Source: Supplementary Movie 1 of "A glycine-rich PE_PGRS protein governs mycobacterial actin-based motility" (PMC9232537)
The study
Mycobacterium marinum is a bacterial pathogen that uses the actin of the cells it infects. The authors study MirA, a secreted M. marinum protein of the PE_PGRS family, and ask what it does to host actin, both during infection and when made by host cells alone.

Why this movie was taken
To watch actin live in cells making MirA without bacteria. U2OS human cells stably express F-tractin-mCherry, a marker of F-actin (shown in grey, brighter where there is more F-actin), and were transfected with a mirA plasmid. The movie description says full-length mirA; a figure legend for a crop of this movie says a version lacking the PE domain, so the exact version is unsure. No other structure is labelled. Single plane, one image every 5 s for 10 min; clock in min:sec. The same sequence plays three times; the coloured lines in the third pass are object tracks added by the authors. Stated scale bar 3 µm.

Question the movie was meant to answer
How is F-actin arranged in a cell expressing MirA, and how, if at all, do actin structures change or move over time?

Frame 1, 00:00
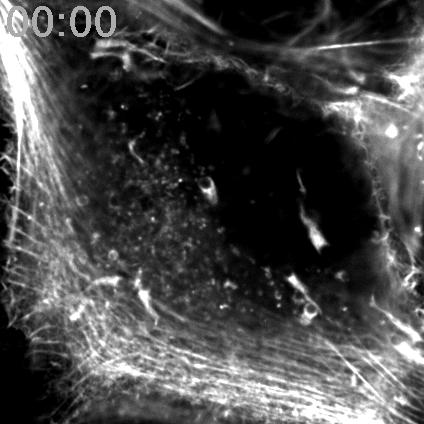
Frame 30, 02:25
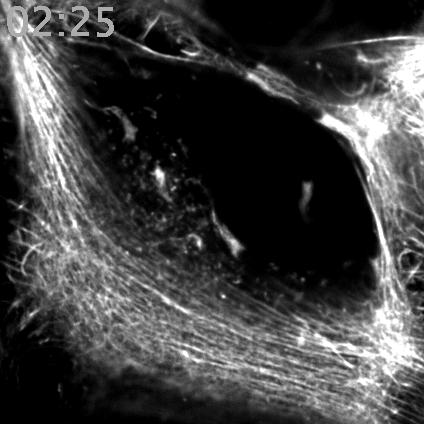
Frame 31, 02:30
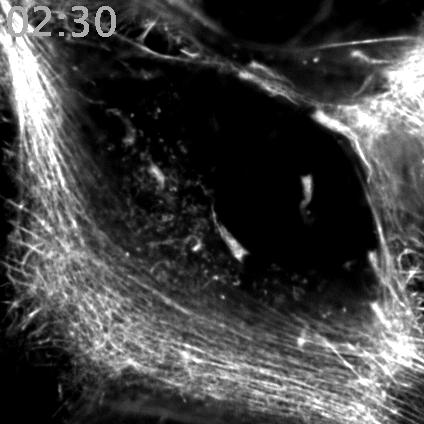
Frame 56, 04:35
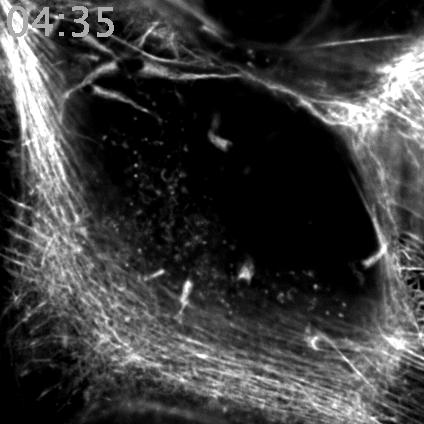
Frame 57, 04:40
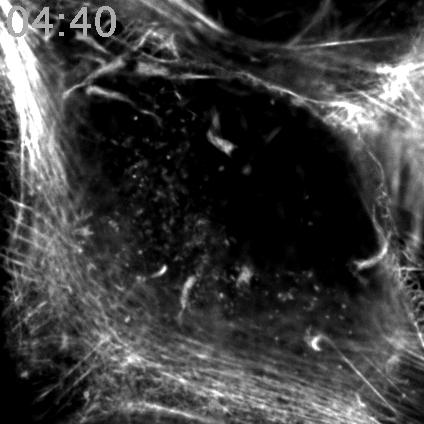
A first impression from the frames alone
One cargo alternates between even shell and comet, perhaps quasi-periodically. Seen: the cargo is a lopsided ring at 00:00, an even ring by 00:50, a comet at 01:40-02:35, an even ring with a thin strand at 03:25, a broad tail at 04:35, an even ring with a strand again at 06:00, and a ring with one-sided actin at 08:30. The even-shell phases fall roughly 2.5 min apart. In other work, beads coated with an Arp2/3 activator move in pulses when shells keep re-forming and breaking (PMC2738636). Inference: this cargo may behave as a relaxation oscillator, with stress building in the shell, rupture, a tail, then closure. Most neighbours keep moving, so the timing looks local to the cargo. The 06:00 rupture coincides with collisions, so few cycles are clean.

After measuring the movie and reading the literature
One droplet repeatedly stalls in an actin shell
In a cell making a mycobacterial protein, one actin-driven droplet (probably a lipid droplet) stopped three times for about a minute with actin around it and then moved off on a new tail, but one droplet and two intervals cannot show a regular clock.

Cells making MirA turn round cargo, identified by the paper as lipid droplets, into actin rockets. The first reader picked one that seemed to alternate between an even actin shell and a comet. First, what is missing: z-stacks, many droplets and perturbations are needed to establish shell closure, period and cause, and none is available here.

For this one droplet the alternation is real. It stalls three times, until 01:05, at 03:00-04:05 and at 05:35-06:35, and runs as a comet in between. Speed is 0.2-0.4 pixels per frame in stalls and 2.5-7.5 in the first two runs. Two of three stalls are clean even rings; the second is uneven, with a filled interior after a focus change. At two of three releases the actin measurably changes side, once by a near reversal and once by about 70 degrees. The 08:30 'ring' is a cup, and late in the movie the droplet creeps slowly without a ring, so slowing and shell are not always coupled.

The best explanation is repeated symmetry breaking, established for beads (PMC2738636), where pulsing is described as repeated breaking of new shells. Other movies support parts only. One of 17 labelled droplets in another cell goes from crescent to ring. One MirA bead in extract runs, stops with actin centred on it and runs again, though without a new heading. A full repeated cycle appears in none of the four other movies.

The oscillator claim is not supported. Two intervals of about 175 and 155 s agree this well by chance in 6-9% of draws, for a droplet chosen after looking. One of three releases coincides with a collision, no clean fourth shell follows, a second droplet looks irregular, and several others hold shells for 135 s. Shell signal does not grow before release in either stall where it could be measured; fluorescence cannot measure stress.

An end-on comet is the main rival, strongest for the second stall. An obstacle may cause some stops. The second droplet opens within 5-10 s of the first in the first minute, so timing local to the cargo is not proved. Focus jumps do not match the transitions.

The paper displays the third ring in Fig. 4b but describes only sustained motility in the passages read. The Fig. 7 image and Supplementary Information were not opened. I rate this a real stop-and-go event in one droplet, a new setting for known behaviour, with period and mechanism unproven.

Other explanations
1. End-on comet pressed along z against a membrane or nucleus: about 0.2 for at least one stall. Against, in stalls 1 and 3: constant radius, dark interior, in-plane strand. For: single plane; filled interior and smaller fitted radius in stall 2; solid blobs at frames 15, 52, 81. Movie 4's stop is a projection and fits this equally well.

2. Obstacle stops the droplet and the shell follows: about 0.3 as a contributing cause. Stalls 1 and 2 lie at the edge of the dark presumed nucleus. Against: it leaves on a new tail, in stall 1 back roughly the way it came. Order of stopping and closure is not resolved.

3. Collision releases stall 3 (1 of 3 releases): about 0.6. Shell signal rises at frames 80-81 as another comet arrives. No collision is seen at the other two.

4. Regular timing by chance: likely. Two exponential intervals agree this well in 6-9% of draws; three dwells within a 75/55 ratio in 2%, or 5-19% for gamma shapes 2-8. The droplet was chosen after looking.

5. Shared cue: about 0.1. A larger droplet B also has an even ring in the first minute and opens at 13-14, within 5-10 s of droplet A; by eye its ring evens at frame 3-4, though the finder counts a ring there from frame 1 to 15. Other comets kept moving and the two diverge later.

6. Focus or display artefact: about 0.03 for the alternation as a whole, but focus may explain the poor ring in stall 2.

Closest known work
PMC2738636 (opened by word search), the nearest: ActA-coated 5 um beads in purified mix plus simulation. Shell, rupture, comet; pulsatile motion described as essentially repeated symmetry breaking as new brittle shells form one after another. Same: shell, opening, exit, new shell. Left as new: one cargo inside a living cell, stops of about a minute, and a changed actin side at release. Difference that weakens the match: there the shell thickens to about the bead radius before cracking; here no thickening was measured.
PMC9232537 (source, opened): droplet rocketing; stop-and-go not described in the passages read.
PMC2737101 (opening only): commentary on the bead paper. PMC3281059 (abstract only): N-WASP WCA-coated beads and fibres in vitro. PMC11076292 (abstract only): actin wave and mitochondrial comet tails.
Five searches found no report of a lipid droplet alternating shell and comet; they cover titles and abstracts of open papers only.

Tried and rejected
An automatic ring finder recovered droplet A at frames 1-14 and a ring beside B at 1-15, but gave many false hits on stress fibres and its output was cut, so it was not used for counts; an earlier version returned nothing. Rim fitting failed in most of stall 2, so shell growth is judged from stalls 1 and 3 only. The track dots are ambiguous after about frame 97, so no fourth interval was taken. The small lower-left ring is lost in fibres. Movie 5 was not tracked. Droplet B's later rings (about frames 19-22, 46, 75, 87, 96-102) look short and irregular, against a shared period, but were judged by eye. An in-print claim of periodicity and a stress build-up claim were dropped.

